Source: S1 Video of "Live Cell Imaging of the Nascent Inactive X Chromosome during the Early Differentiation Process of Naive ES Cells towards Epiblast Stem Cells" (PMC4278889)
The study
The authors switch female (XX) mouse embryonic stem cells from 2i plus LIF to FGF4 plus Activin A, driving them towards epiblast-like cells, and study how X chromosome inactivation begins. To follow it live, they use transgenic cells (from line HP3-10) expressing Ezh2, a PRC2 component, fused to the fluorescent protein Venus.

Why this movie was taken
To follow individual differentiating cells over a long period. Venus cells were mixed 1 to 3 with non-fluorescent parental cells. Left panel: apparently transmitted light; right panel: apparently Venus fluorescence of the same field (panels are unlabelled), probably a maximum projection of 10 planes 1.2 µm apart. Venus reports nuclear Ezh2; local bright foci are used as the marker of the nascent inactive X. Arrows added at certain times point to cells of interest. Wide-field, 40× objective, one stack every 12 min. The exact clone (probably Z8.1), start time after the switch and scale are not given. Dead cells were flushed away from time to time.

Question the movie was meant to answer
What happens over time to the arrowed cell, any descendants, and their nuclear Ezh2-Venus signal?

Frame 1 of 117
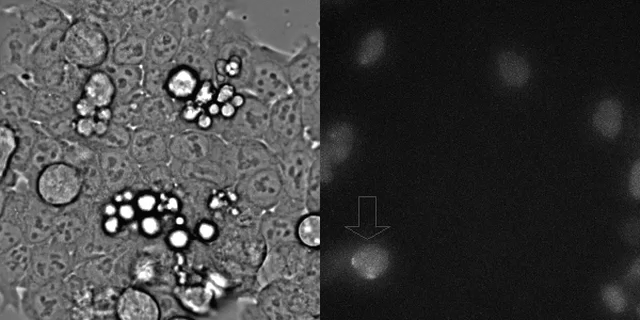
These are female mouse embryonic stem cells leaving the naive state. FGF4 and Activin A push them towards an epiblast-like identity, a shift that in XX cells sets off silencing of one X chromosome. In the established sequence, the X to be silenced makes Xist RNA, which coats it and brings in PRC2. Ezh2, the catalytic subunit of PRC2, then methylates histone H3 at lysine 27. Ezh2-Venus reports where PRC2 gathers: spread through the nucleus before Xist coating, and additionally concentrated in a local focus on a nascent inactive X. Filming individual cells asks whether such foci persist, disappear or pass through division.

The cells have already formed a closely packed sheet, with prominent nucleoli in their nuclei. Clusters of round, refractile bodies on it are probably dying cells and apoptotic fragments, consistent with the stress of the switch. Only scattered nuclei carry Venus, as expected from dilution with unlabelled parental cells, and most show a diffuse pool without a clear focus.

The arrowed nucleus, in interphase, is brighter and seems to concentrate Ezh2 at two places on its periphery. This might mean PRC2 on both X chromosomes, but one territory seen in parts, or non-X accumulation, cannot be excluded from one projected frame.

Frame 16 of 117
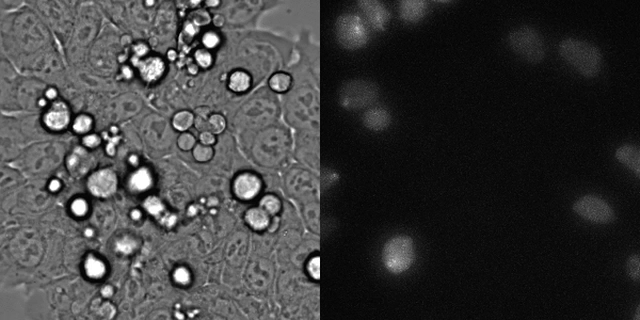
The arrowed cell stays in one cell cycle phase, apparently interphase, for these three hours, and it keeps PRC2 locally concentrated while its nucleus moves and deforms. The nucleus narrows into a dumbbell from frame 8 to 10, then returns to a single rounded body by frame 13, with no daughters. This looks like a nuclear division but is better explained by squeezing between neighbours in the crowded sheet.

The two Ezh2-Venus foci seen at the start persist through frames 1 to 7, and travel around the nuclear edge together, as expected if nuclear rotation carries two chromatin-bound domains. Both lie in the lower lobe of the dumbbell at 9 to 10 and are still separable at 13. From frame 14 they give way to one patch toward one end, probably because the domains overlap in projection or have come together. Lasting for over two hours, two foci are not a passing flicker, but Venus cannot tell two X chromosomes from two parts of one territory.

Some other labelled nuclei also hold foci, including one at the field's edge that keeps its spot for most of the interval, so the arrowed cell is not unique. Meanwhile, cells rearrange and fresh blebbing bodies appear, so death continues alongside differentiation.

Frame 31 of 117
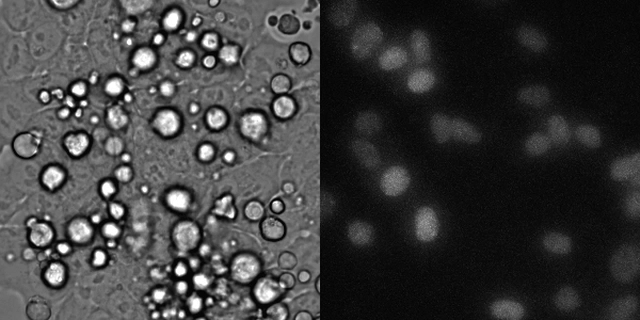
The arrowed cell has divided. It stays in interphase through frame 25, with Ezh2-Venus enriched in one patch at the edge of an enlarging, then bent nucleus; the patch weakens from 24 to 25. At frame 26 the cell is in mitosis: Venus fills a broad, round area, crossed by a brighter band. The nuclear envelope has probably opened, letting nuclear Ezh2 mix into the cytoplasm, while the band is probably Ezh2 still on aligned chromosomes. Other work finds PRC2 retained on mitotic chromosomes but not enriched on the inactive X, while Xist RNA leaves it at anaphase (PMC12431858). By frame 27 two bright masses lie close together within a hazy halo, by 28 they are compact daughter nuclei, and by 31 these have moved apart.

Neither daughter shows a clear focus yet. The local enrichment on the nascent inactive X may have been lost at mitosis and not yet rebuilt, or a small domain may be hidden by the diffuse pool or lie out of focus.

Other labelled cells divide too, including an upper neighbour that had a focus, so labelled nuclei become more numerous. Refractile dead bodies also accumulate, so proliferation and death run together.

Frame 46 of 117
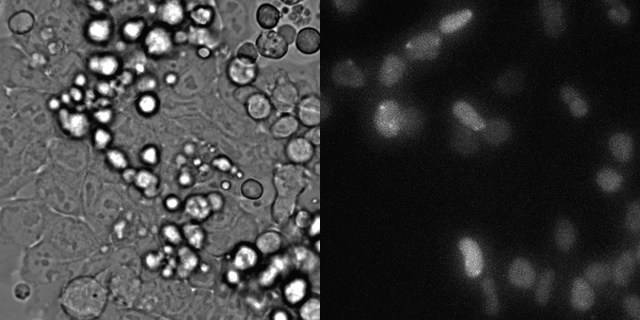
The arrowed cell's division is supported by arrows on both bright nuclei at frames 34 and 39, and both daughters are alive, in interphase and moving apart. Their separation roughly triples by frame 43 and then levels off, so sisters are not held together in this sheet; migration and crowding by neighbours probably both contribute. Both retain a strong nuclear Ezh2-Venus pool, as expected if they inherited the mother's high expression.

The two daughters regather PRC2 at different times. In the upper one, faint local brightening at 38 to 39 becomes a distinct spot by about 40, some two and a half hours after division, and two spots stand out at 45 to 46. The persistence of both through changes of nuclear shape argues for chromatin binding rather than texture. This fits Ezh2 returning to Xist-coated chromatin after mitosis, and two sites had also been present in the mother. The lower daughter stays essentially diffuse, with no spot clearly above the grain of its pool.

Above them, another nucleus carries a small peripheral focus repeatedly from frame 33 to 46, suggesting a stable PRC2 domain. Dying bodies remain abundant.

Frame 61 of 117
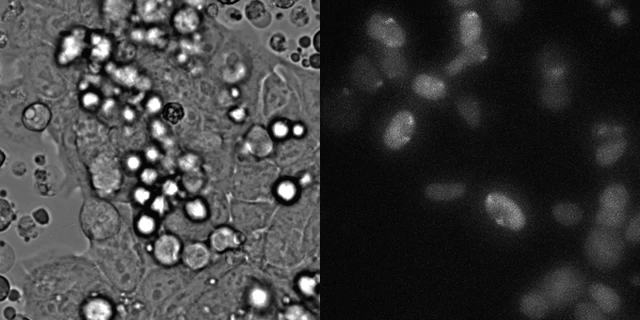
Both daughters, arrowed at frames 50, 55 and 60, remain in interphase, and PRC2 is now regathered in both. The upper one keeps two Ezh2-Venus points in most frames from 47 to 57, and again at 61 after its nucleus was squeezed thin at frame 60. The lower one, diffuse until now, shows an edge spot at 49, a patch of enrichment from about 51 to 53, and a distinct spot from then to 60, with two or more points by 61. It therefore regained visible enrichment around two hours later than its sister, so Xist coating or PRC2 recruitment need not restart at the same time in two cells born together, although a weak early domain could hide in its brighter pool. Several points per nucleus cannot yet be equated with separate X chromosomes.

Other nuclei above also carry foci, so this state is shared. The daughters stop separating and draw closer until about frame 58, arguing against steady dispersal. A cell-free gap opens beside the sheet, probably from retraction or cell loss, while large rounded cells at its margin may be mitotic or swelling before death.

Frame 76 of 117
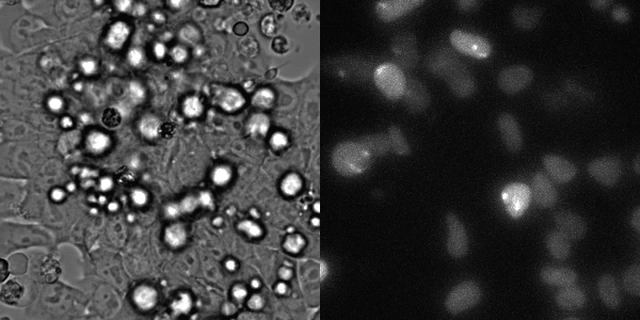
Neither daughter has divided again, and both, arrowed at 65, 70 and 75, keep Ezh2-Venus concentrated at discrete sites for these three hours, so the PRC2 enrichment that reappeared after mitosis is lasting. Two sites per nucleus now recur in both. The upper daughter has two in most frames from 61 to 68 and again at 73 to 76. The lower one, as its nucleus elongates and rounds, shows two at 66 to 70 and two strong ones at 73 to 76. In other female ES cells leaving the naive state, about 30% of Xist-expressing cells coat both X chromosomes (PMC5989057), so PRC2 on both Xs is plausible; a tetraploid cell silencing two of four Xs, or two parts of one territory, would look the same. The lower nucleus's brightening may reflect compaction rather than more Ezh2.

Two neighbouring nuclei also hold edge foci, one from frame 63 to 73 and the other ending with a strong single spot, which supports stable chromatin binding. At the gap's margin a rounded cell pinches into a dumbbell at frame 62, so at least that one was in mitosis. The gap largely refills by frame 66, so cells spread into it and the earlier retraction was temporary; dying bodies remain abundant.

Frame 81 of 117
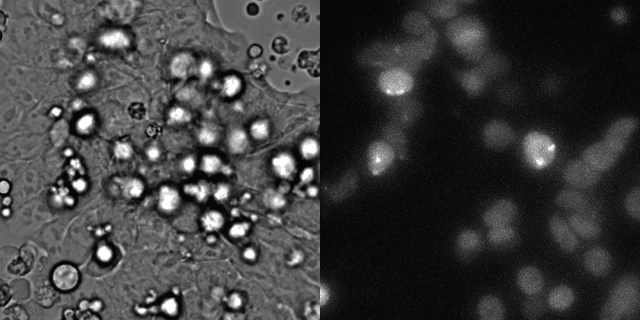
Both daughters remain in interphase nearly eleven hours after division, and both keep PRC2 concentrated at discrete sites. The arrows at frame 80 mark the same two bright nuclei.

The right-hand daughter, called the lower one earlier, shows two points of similar strength in every frame from 77 to 81. They lie near one end through 80 and farther apart by 81, as expected if two bound domains turn with the nucleus. They could be two X territories or parts of one, since Ezh2-Venus alone does not identify the chromosome. The other daughter becomes smaller and sharper from frame 79, with one or two spots through 81, so its earlier breadth was probably defocus or overlap with dimmer neighbours.

An upper neighbour with a focus at one end through frame 79 turns broad and diffuse at 80 to 81, with a brighter band across it at 81. It is probably in mitosis, as the mother was when she looked like this, but no daughters are visible yet and defocus could look similar.

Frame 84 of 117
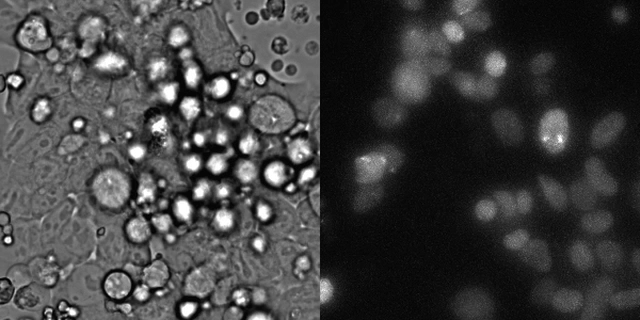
The two tracked daughters stay in interphase about eleven hours after birth, and both keep PRC2 at two edge sites. The right-hand daughter's points persist in all three frames as its nucleus turns and lengthens, and its sister, the smaller bright nucleus nearer the sheet's other side, shows two points along its upper edge at 83 and 84. The sisters therefore still look alike, with no sign yet that either is preparing to divide.

Mitosis is under way in cells around them. Above the sister, an unarrowed bright nucleus is compact through 83, and at 84 its Venus becomes broader and dimmer without a focus, with a faint rounded outline in transmitted light. It is probably entering mitosis, with nuclear Ezh2-Venus spilling into the cytoplasm; defocus could look similar, and two daughters would settle it.

The upper neighbour suspected of mitosis supports this reading. Its diffuse signal gives way to two compact nuclei at frame 82, which move apart by 84 without clear foci, suggesting that local PRC2 enrichment is rebuilt only later. Large, pale rounded cells appear nearby; these may be mitotic or swelling before death.

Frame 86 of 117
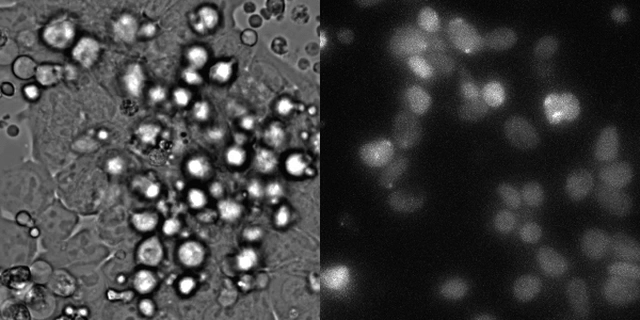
The two tracked sisters are both still in interphase, about eleven and a half hours after birth, and both keep Ezh2-Venus enriched at discrete sites; the arrows at frame 85 mark them. The right-hand daughter keeps its two points at the lower end through 85. By 86 its nucleus is broader and indented, with its strongest focus further inward, probably because it turned or was squeezed while the bound domains moved with it. In its sister, two points are clear at 85 and fainter by 86, which could be rotation or defocus as easily as PRC2 release.

The unarrowed cell that turned diffuse did divide: it becomes two blurred bodies at 85 and two compact, similarly bright nuclei, without clear foci, by 86. Some of the large, pale rounded cells are also gone by then, and paired bodies at 85 suggest division for some, although collapse remains possible. Among the upper cells, one unarrowed nucleus carries a sharp edge spot and a weaker one on its opposite side.

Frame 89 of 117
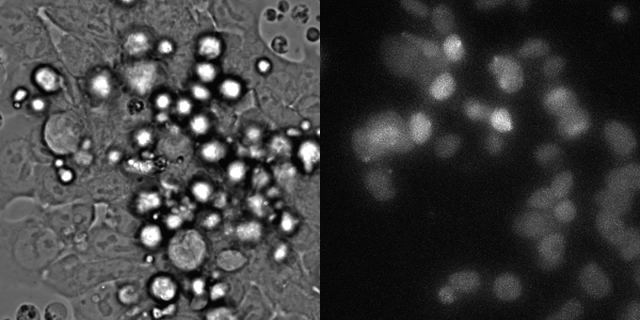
The right-hand daughter has now divided, about twelve hours after its mother. Its two foci are still present in the indented nucleus at frame 86, then the signal becomes broad and blurred at 87. At 88 a brighter band crosses it, as in the mother's mitosis, and at 89 two similarly bright nuclei lie side by side, still joined by a hazy signal. The nuclear envelope probably opened around 87, letting Ezh2-Venus spread through the cell while some stayed on the aligned chromosomes. Neither new nucleus shows a clear focus, repeating the pattern after the mother's division, although a small domain could be hidden.

The sister, if I have followed it correctly, is at most a frame or two behind. Its signal broadens from 87, a brighter bar appears at 88, and at 89 a large rounded cell lies in the same place in transmitted light, as expected in mitosis. Two cells born together have thus kept nearly the same cell cycle length. Small points at its edge probably belong to an overlapping dim neighbour that carried one before.

The unarrowed upper nucleus keeps edge foci on opposite sides, so more than one PRC2 site is not unique to the arrowed lineage.

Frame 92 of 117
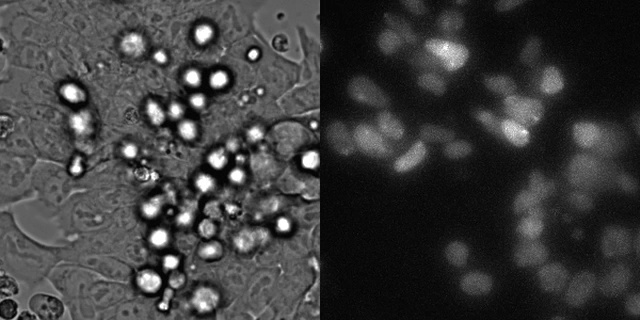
The right-hand daughter's division is now confirmed: arrows at frame 90 mark both of its progeny. These granddaughters move apart quickly, more than doubling the distance between their nuclei in 36 minutes, probably as they respread and neighbours push between them. Both keep a compact, similarly strong nuclear Ezh2-Venus pool, so import after envelope reassembly seems complete. Neither shows a convincing focus, so PRC2 has probably not regathered on the nascent inactive X, although the diffuse pool could hide a small domain.

The sister's broad signal separates into several smaller nuclei by frame 92, and the large rounded cell there is gone. This fits division, but overlapping neighbours and absent arrows leave its progeny unidentified.

Beside the lower granddaughter, a dim, compact nucleus at frame 90 becomes broad and diffuse as a large rounded cell appears there by 92, probably another mitosis. Unarrowed central nuclei still carry edge foci, so the foci are not lost across the whole field.

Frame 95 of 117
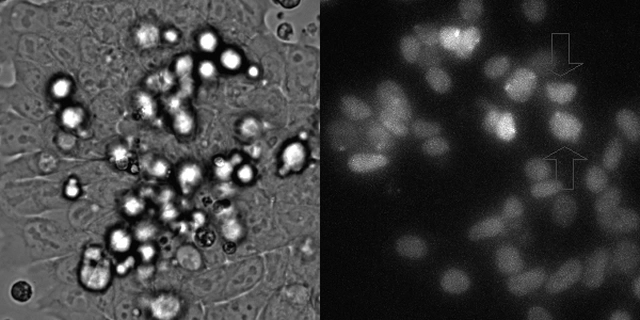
The arrowed granddaughters stay in interphase but stop moving apart. Over these 36 minutes the distance between their nuclei falls by nearly half, and the arrows at frame 95 mark them as close neighbours again. Their rapid separation was therefore probably post-mitotic respreading and jostling in the sheet rather than lasting migration, much as their mother and her sister drifted apart and then approached.

About 70 minutes after division, both keep a strong nuclear Ezh2-Venus pool. The lower one looks slightly mottled, but neither holds a convincing focus, so PRC2 has probably not yet regathered into a resolvable domain. By contrast, an unarrowed nucleus just beside the upper granddaughter shows an edge spot at frames 93 to 95, so foci can be resolved here.

The dim cell suspected of mitosis stays broad and diffuse at 93, then gives way to two small, adjacent nuclei by 94, as its rounded outline disappears, which supports division. A large, lobed body appears at 93 in the sheet's lower part, probably another dying cell.

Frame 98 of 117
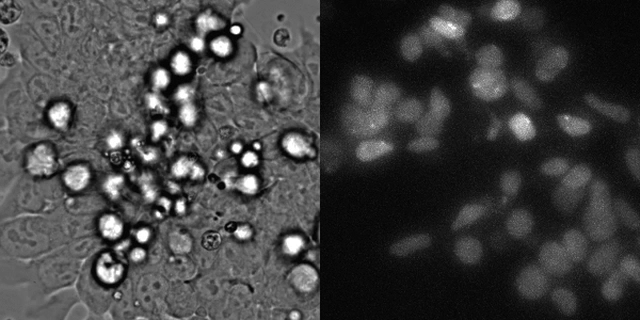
PRC2 may be starting to regather in one granddaughter. The lower one's nucleus narrows and elongates from frame 96, and by 97 and 98 it carries a small bright point at its upper edge, about 95 to 110 minutes after division. This is earlier than in either daughter after the mother's division, and fits Ezh2 re-binding a Xist-coated X. However, the narrowed nucleus could exaggerate local brightness, so the spot needs to persist. The upper one looks dimmer and broader by 98 without a clear focus, perhaps from flattening, defocus or overlap with a dim neighbour seen above it at 97.

Without arrows, I follow both by continuity. They stay close until 97, then separate to almost twice their frame 95 distance, so their approach was only temporary jostling.

Among labelled cells at the sheet's other side, a broad diffuse signal at 96 and 97 resolves into several nuclei by 98, suggesting mitosis, though overlap could mimic it. A large, pale cell rounds up at the lower margin at 96 and is replaced by smaller paired bodies at 97 and 98, so division is likelier there than swelling before death.

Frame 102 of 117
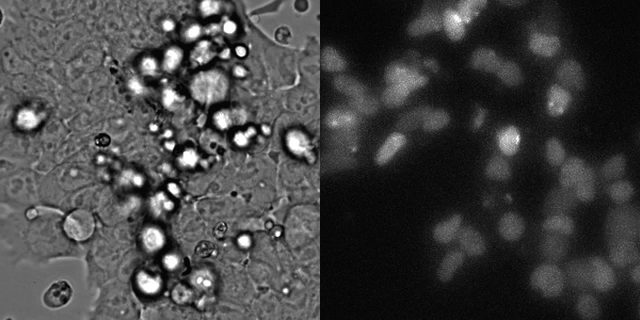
PRC2 now looks more convincingly re-concentrated in the lower granddaughter. Its Ezh2-Venus spot persists at one end of the nucleus through frames 99 and 100, over two hours after division, and the arrows at frame 100 confirm this cell's identity. The spot survives as the nucleus moves and broadens, so narrowing alone is unlikely to explain it. This fits Xist-dependent rebinding, though Venus alone cannot show that the site is the X. At 101 and 102 two points stand out, so a second site has either come into view as the nucleus turned or gained PRC2 later than the first. Two sites were also seen in its mother and grandmother.

The upper granddaughter, also arrowed, remains in interphase with a dimmer, mostly diffuse signal. Its sister may have regathered PRC2 sooner, but defocus could hide a small focus. The two nuclei stay separated, coming closer by 102.

A bright, unarrowed nucleus near the lower granddaughter retains edge enrichment. At the sheet's margin, a large, pale cell rounds up at 101, either in mitosis or swelling before death.

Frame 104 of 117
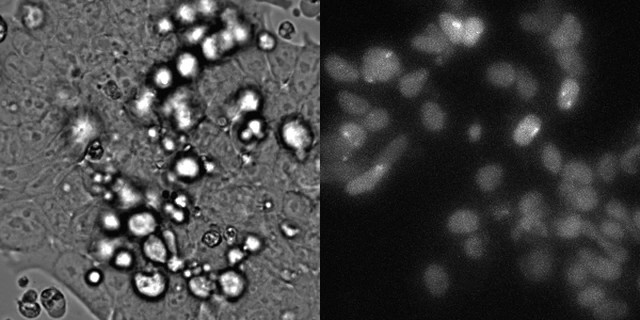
The nucleus I take to be the lower granddaughter stays in interphase and keeps Ezh2-Venus locally enriched, about three hours after division. It has the same two points near its edge at both 103 and 104, even as it lengthens and turns, so the regathering of PRC2 begun earlier now looks sustained, and at two sites rather than one that moves. Two X territories still cannot be told from two parts of one. The nucleus above it, probably its sister, stays dimmer and diffuse, and by 104 it is broad and overlaps a faint neighbour, which could hide a small focus.

The bright unarrowed neighbour differs: its PRC2 signal lies at one end of an elongated nucleus at 103, then as a short bar along one side of a more compact nucleus at 104. This probably reflects one bound domain seen from a new angle.

The pale cell that rounded up at the margin is smaller at 103 and gone by 104, its fate unseen. By 104 the sheet covers more of the adjacent gap, showing that these cells still spread despite the many dying bodies.

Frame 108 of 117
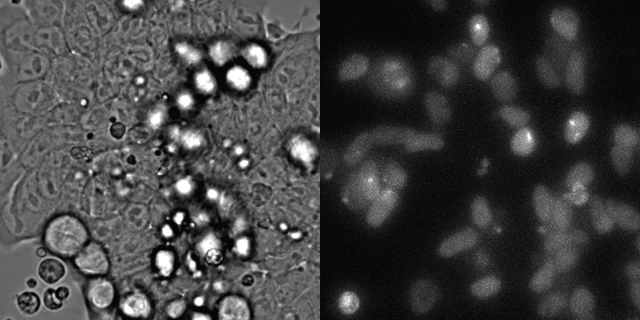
The lower granddaughter, confirmed by the arrows at frame 105, keeps PRC2 locally bound nearly four hours after division. Two Ezh2-Venus points are present in every frame from 105 to 108, lying toward opposite ends of the nucleus from 106, with the upper one the stronger. Their steady persistence while the nucleus turns supports two stable chromatin sites rather than one seen from different angles, though not necessarily two X chromosomes. The bright unarrowed neighbour is a useful contrast: it keeps one edge focus throughout, with no second point, under the same imaging, so two sites are not produced by the optics.

The upper granddaughter, also arrowed, stays in interphase with a dimmer, mostly diffuse pool, so the sisters' difference holds. They steadily separate, with a dim, elongated neighbour between them.

At the sheet's margin, cells nearly close the gap by 106, then large pale cells round up as it reopens at 107. By 108 smaller bodies lie where one of them was, which favours mitosis for it. A bright round Venus signal in the gap at 108 coincides with a granular dead body, so it is probably retained Venus or autofluorescence.

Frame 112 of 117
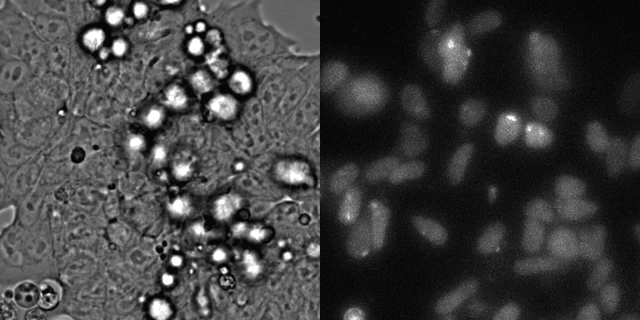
The lower granddaughter keeps PRC2 bound about four and a half hours after division. Arrows at frame 110 identify it as the right-hand member of a close bright pair. Its stronger Ezh2-Venus focus moves from the upper edge to the side facing its unarrowed neighbour by 111 to 112, probably by rotation, while its second, weaker point remains visible at 109, 111 and 112. The neighbour's single focus also faces inward at 110, then forms a short bar on its upper edge. The two nuclei approach, probably through crowding; they are not new sisters, since both were already distinct.

The upper granddaughter is compact at 110 but broad by 111 to 112. Overlap with the dim nucleus beside it is likelier than mitosis this early. Faint points at its side at 110 and its upper end at 112 might be its first PRC2 focus, but need to persist.

The large pale marginal cells are mostly gone by 109, and flat sheet then covers much of the gap. That fits cells respreading after mitosis, though loss cannot be excluded.

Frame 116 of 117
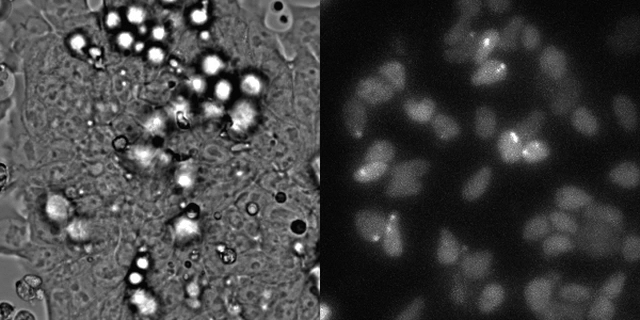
The lower granddaughter, marked by the only arrow at frame 115, still holds PRC2 locally about five and a half hours after division. Its stronger Ezh2-Venus focus sits on the side facing its unarrowed neighbour from 114, and the weaker second point is clear at 113 and 116 and faint between. The neighbour keeps its single short bar throughout, as expected of a stably bound domain.

The probable upper granddaughter stays dim and overlapped. The point at its upper end becomes clearer at 113, which fits a first PRC2 focus about five hours after division, but it is not resolved by 114 to 116. Overlap or defocus may have hidden it, so the sisters' difference could be partly one of visibility.

At the top, one bright shape resolves into two nuclei by 115, each with a focus. Overlapping cells sliding apart explains this better than division, since the foci never disperse. Foci also mark several left-hand nuclei.

Two large pale rounded cells appear at 114; one becomes a pair at 115 and the other at 116, which supports mitosis for both.

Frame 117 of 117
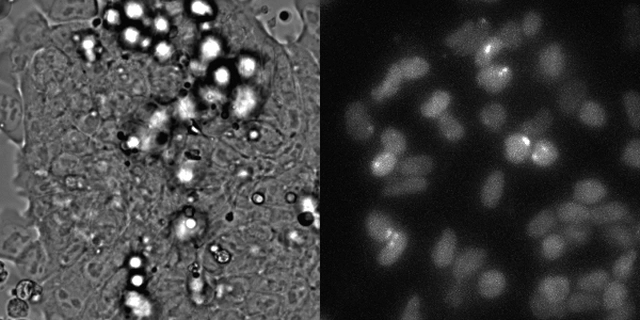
The lower granddaughter ends the movie in interphase with PRC2 still locally bound, nearly six hours after its division. Two Ezh2-Venus points are visible, the stronger on the side facing its unarrowed neighbour and the weaker near its upper edge. The neighbour keeps its single bar, now also facing inward, probably because the nucleus turned. The probable upper granddaughter shows no convincing focus, though overlap limits that reading.

Over about 23 hours, then, this lineage lost visible enrichment around each division and regained foci afterwards, usually two per nucleus, in both daughters and in at least one granddaughter. That fits local PRC2 enrichment ending at mitosis and being rebuilt by Xist, but Venus alone cannot show that these sites are the X.

Elsewhere, a broad dim left-hand signal resolves into two elongated nuclei, through division or overlapping cells sliding apart. The two foci-bearing nuclei at the top persist. Two refractile bodies at the left disappear, probably newly divided cells flattening into the sheet, though detachment is possible.

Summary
Female ES cells leaving the naive state begin silencing one X. In the established sequence, Xist RNA coats that X and leads to PRC2 recruitment, so Ezh2-Venus gathers in a nuclear focus above a diffuse pool. The arrowed cell started with two peripheral foci, which later gave way to one patch. At 5.0 h its Venus became diffuse with a brighter band, apparently in mitosis, and two nuclei without clear foci appeared by 5.2–5.4 h. One daughter regained a focus by about 7.8 h and the other only from about 9.6–10.4 h; both then carried two sites in many frames. One divided at about 17.2–17.6 h, roughly 12 h after its mother, and its sister probably within a frame or two. Of the two arrowed granddaughters, one showed a focus from 19.2 h and two from 20 h to the end, while the other stayed mostly diffuse. The simplest reading is that local PRC2 enrichment ends at mitosis and is rebuilt in the next interphase. Some Ezh2 probably stays on mitotic chromosomes generally, as found elsewhere, without favouring the inactive X (PMC12431858). Proliferation and cell death continued together in the sheet.

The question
The movie answers this partly. The arrowed cell divided (frames 26–28, both daughters arrowed from 30); one daughter divided again (87–89, both progeny arrowed at 90). Visible enrichment was lost around each division, while a strong nuclear pool returned quickly. Foci reappeared in both daughters (from about 40 and 49–53) and in one granddaughter (97–117, arrowed at 100, 105, 110 and 115). The second granddaughter showed only a brief possible focus (113). The sister branch's progeny could not be identified. Arrows recur about every five frames, and identity between them relies on continuity; projection, rotation and defocus can hide a focus briefly. Venus alone cannot show that a focus is the X.

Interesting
First, three generations of this lineage carried two foci (frames 1–13, 45–57, 66–86, 101–117), while a bright neighbour imaged alongside kept one (104–117). Two sites are certain; their meaning is not. Other female ES cells at this stage often coat both Xs with Xist (PMC5989057). That state is reported as transient, so its recurrence over 23 h could instead mean a tetraploid lineage silencing two of four Xs, or one territory seen in two parts. Xist RNA FISH with X-chromosome paint and DNA content, or live allele-specific X tags, would separate these.

Second, sisters differed in timing. One daughter regained a focus around two hours before the other, and one granddaughter regained two foci while its sister stayed mostly diffuse for hours. This could mean unequal Xist re-expression or PRC2 recruitment. Confidence is moderate for the daughters, which were both well resolved, and low for the granddaughters, because overlap and defocus could hide a focus. Confocal tracking of many sister pairs, ending in Xist RNA FISH and H3K27me3 staining, would test it.

Third, enrichment returned about 1.6 h after the second division, against about 2.6 h and 4.4–5.2 h in the two daughters after the first. Recruitment may speed up as differentiation advances, but the spread between sisters is as large as the difference between generations, so confidence is low. Measuring division-to-focus delay across many cells, with live Xist labelling, would test this.

